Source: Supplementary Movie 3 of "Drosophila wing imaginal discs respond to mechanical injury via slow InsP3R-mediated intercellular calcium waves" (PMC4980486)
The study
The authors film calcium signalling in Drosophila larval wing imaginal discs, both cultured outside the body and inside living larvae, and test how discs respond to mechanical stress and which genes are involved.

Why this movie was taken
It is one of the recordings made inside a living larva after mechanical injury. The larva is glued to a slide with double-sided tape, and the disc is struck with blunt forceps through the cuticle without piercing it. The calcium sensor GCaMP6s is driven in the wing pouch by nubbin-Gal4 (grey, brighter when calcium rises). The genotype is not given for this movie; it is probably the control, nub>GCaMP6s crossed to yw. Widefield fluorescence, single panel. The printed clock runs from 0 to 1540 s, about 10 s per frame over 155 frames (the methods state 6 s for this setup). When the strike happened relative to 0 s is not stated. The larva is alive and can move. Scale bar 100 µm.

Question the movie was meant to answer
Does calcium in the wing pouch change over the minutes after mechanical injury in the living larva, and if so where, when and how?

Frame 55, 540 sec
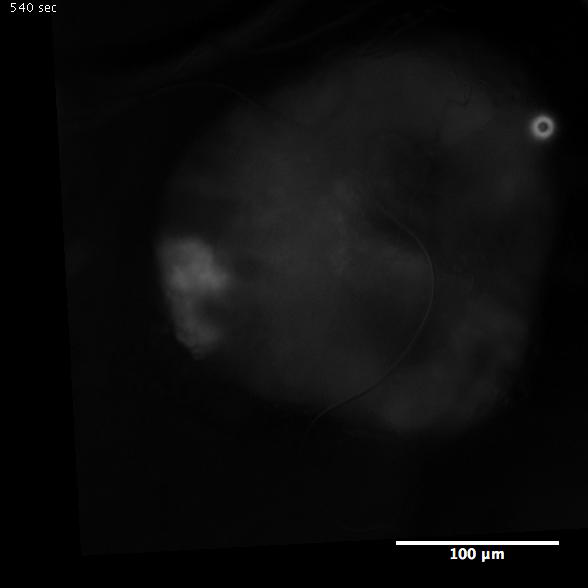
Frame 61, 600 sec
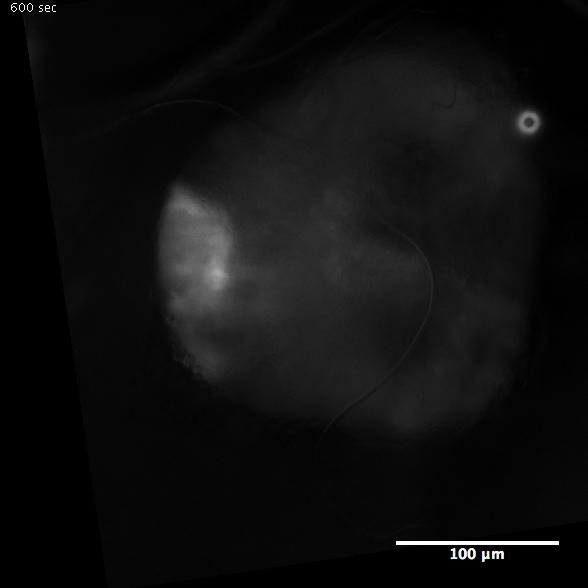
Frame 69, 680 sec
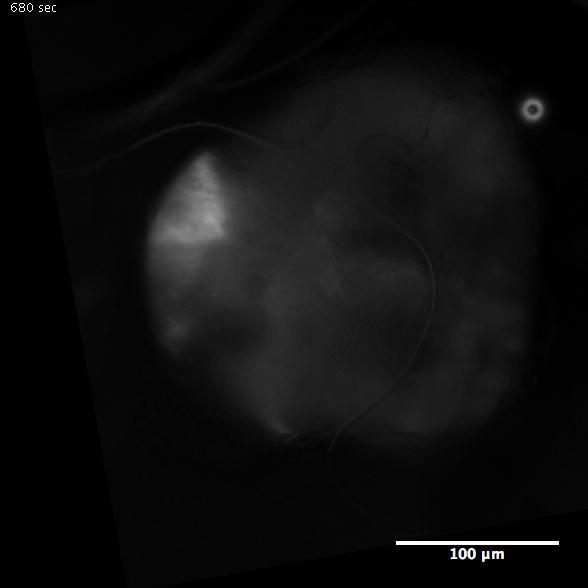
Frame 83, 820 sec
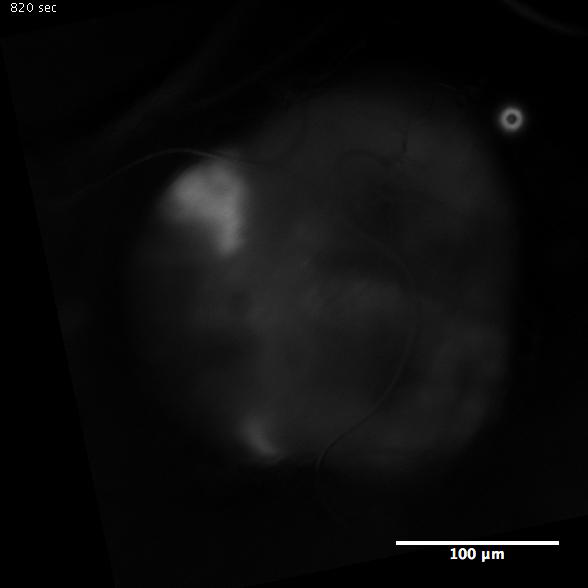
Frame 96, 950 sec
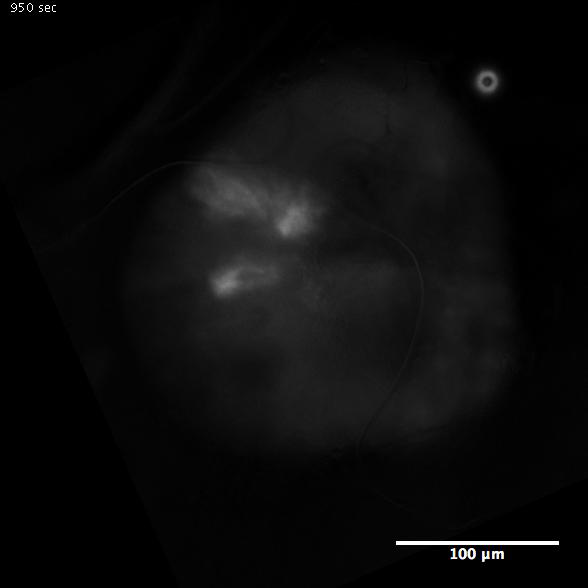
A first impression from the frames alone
Second and third calcium pulses repeat the same start site, route and timetable about 690 to 700 s apart. Frames: edge cells light at 450-500 s and again at 1200-1210 s. In both passes the signal spreads along the edge, clears behind itself, occupies a wedge (about 660-820 s and 1350-1460 s), then grows from the wedge's inner side. Inference: one long-lived pacemaker group plus a fixed conduction path would give this better than random restarts. Lasting IP3 production at that site could make it a pacemaker. Recurrence is known in cultured discs; the repeat of path and timing inside one living larva is what deserves measurement. There is no unstruck control, so injury is not shown as the cause.

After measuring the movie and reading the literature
Two calcium waves retrace one route in larva
Inside one injured living fly larva, the two calcium waves whose starts were filmed began close together on the edge of the wing primordium and crossed the shared tissue in nearly the same order, while the timing between waves was not fixed.

No experiment here can show a pacemaker or an injury cause: the start site was not manipulated, the strike position is unknown, and there is no unstruck recurring disc. What can be tested is whether waves repeat, and in one larva they do, once.

The wing pouch carries three calcium waves. The first is under way when filming begins; the second starts at 450-490 s and the third at 1200 s. After correcting a roughly 50-degree tissue rotation on fixed anatomy, 2 of 2 filmed onsets lie on the same edge, about 5 µm apart once spreading, or up to about 15 µm if the first flickers are compared. That is near the registration limit. Both waves run along the edge, clear behind themselves, fill the neighbouring wedge and grow inward. Of 1,357 pixels lit in the third wave, 1,325 were lit in the second, in nearly the same order: rho 0.93, median lag 690 s. The match survives threshold changes and removal of distance (0.71-0.75), and collapses when the third wave is reversed (0.88 to 0.22).

The 'timetable' is weaker. Only 43% of the second wave's area can be compared. A side lobe lit in the second wave is missing from the third, and the lag shrinks along the route, although median local front speed is unchanged. The first wave's later stages resemble the second's at about 967 s, against 678 s for the next pair. These are different parts of the route, the first onset is unseen, and pixel onset order between those two waves does not correlate (0.11). So a strict clock is not supported.

The start site is lit in frame 1 and fades within 40 s, but is dark at the matching stage of the second wave. A strike response, like those outlined in Fig. 3, or an earlier pulse would both fit.

A lasting excitable edge group feeding a fixed layout is my preferred reading. A uniform drive or larval movement could look similar; re-entry is unlikely but not excluded, since weak scattered signal remains between waves.

Most of this is known in kind. The paper says cultured discs repeat their pattern and that this larva's waves recur without a constant period. PMC5317010 describes replicated paths and nearby origins in cultured discs, but no such waves in larval wing discs. What I did not find in print is this route measurement in a living larva. Seconds are provisional because the printed clock conflicts with the methods.

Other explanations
1. Tissue-wide drive, such as a circulating ligand, with the most excitable edge firing first. For: cultured discs wave under uniformly supplied fly extract. Against: only 4/41 unstruck discs waved in the source. Not separable from a local source here; compatible with the best explanation; about 0.35.
2. Larval movement or strain repeatedly triggering the same edge. For: the authors suspected strong movement as a trigger and this larva moves. Against: nothing specific; I did not test movement against onset. About 0.15.
3. Re-entry, the wave circling back. For: transit time and interval are similar. Against: pass 3 starts while pass 2 is confined to the far right block, and between passes 1 and 2 (frames 34-45) above-threshold area is small. It is not zero: 3-131 of 6,958 pixels, and I did not map where these lie. A path outside the imaged or nubbin-expressing tissue is not excluded. About 0.1.
4. Independent random restarts. For: only two onsets. Against: close onsets and correlated routes. About 0.05.
5. Artefact of registration, bleaching or saturation. For: local errors reach 4.9 µm (one frame's median) and 14 µm (single tiles). Against: the result survives re-registration and thresholds, and fails when reversed. Under 0.03 for the route; more for the exact start-site distance.
6. Clock error. Methods state 6 s per frame, and by eye Movie 2's printed times run about three times those of Fig. 1d. Changes seconds, not order or ratios.

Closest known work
Nearest: PMC5317010 (opened). Cultured discs: propagation paths 'replicated in a remarkably similar pattern with each oscillation', and waves in one disc 'often initiated near the same location'. Differs: ex situ with fly extract; oscillatory waves not seen in wing discs in vivo. Left as new: a measured route repeat in one living struck larva, with unequal timing.
PMC4980486 (source, opened): pattern repetition stated for cultured discs, recurrence for this larva; route and origin in the larva not measured.
PMC8601605 (passages read): model of high-IP3 'initiator cells' and 'standby cells' with periodic waves; same idea as the proposed pacemaker.
PMC11856899 (passages read): butterfly pupal wings in vivo, oscillations every 5-7 min at a puncture; repeated waves from damage, no route comparison in passages read.
PMC4445562 (passages read): butterfly pupal wings, waves radiate from a damaged site about every 5 min.
PMC12153901 (review, passages read): cites release of compression triggering waves in cultured discs.

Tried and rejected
A first, finer registration gave no output; a coarser one replaced it. Pass 1 to 2 onset order failed over all usable pixels (rho 0.22; contaminated by pixels already lit at time zero) and in the central subset (0.11), so the pass 1 claim rests only on frame matching and clearing order. Faster conduction in pass 3 is dropped as a claim: the lag shrinks along the route, but median local front speed is the same in both passes. Re-entry was examined but not excluded. The pixel-interval statistic on Movie 1 (quartiles 20-71 frames) is probably split by flicker and was replaced by the frame-correlation peak. The clone movie gave only weak peaks (up to 0.15). Movement was not tested as a trigger. Relevant work outside this search index was not tested.

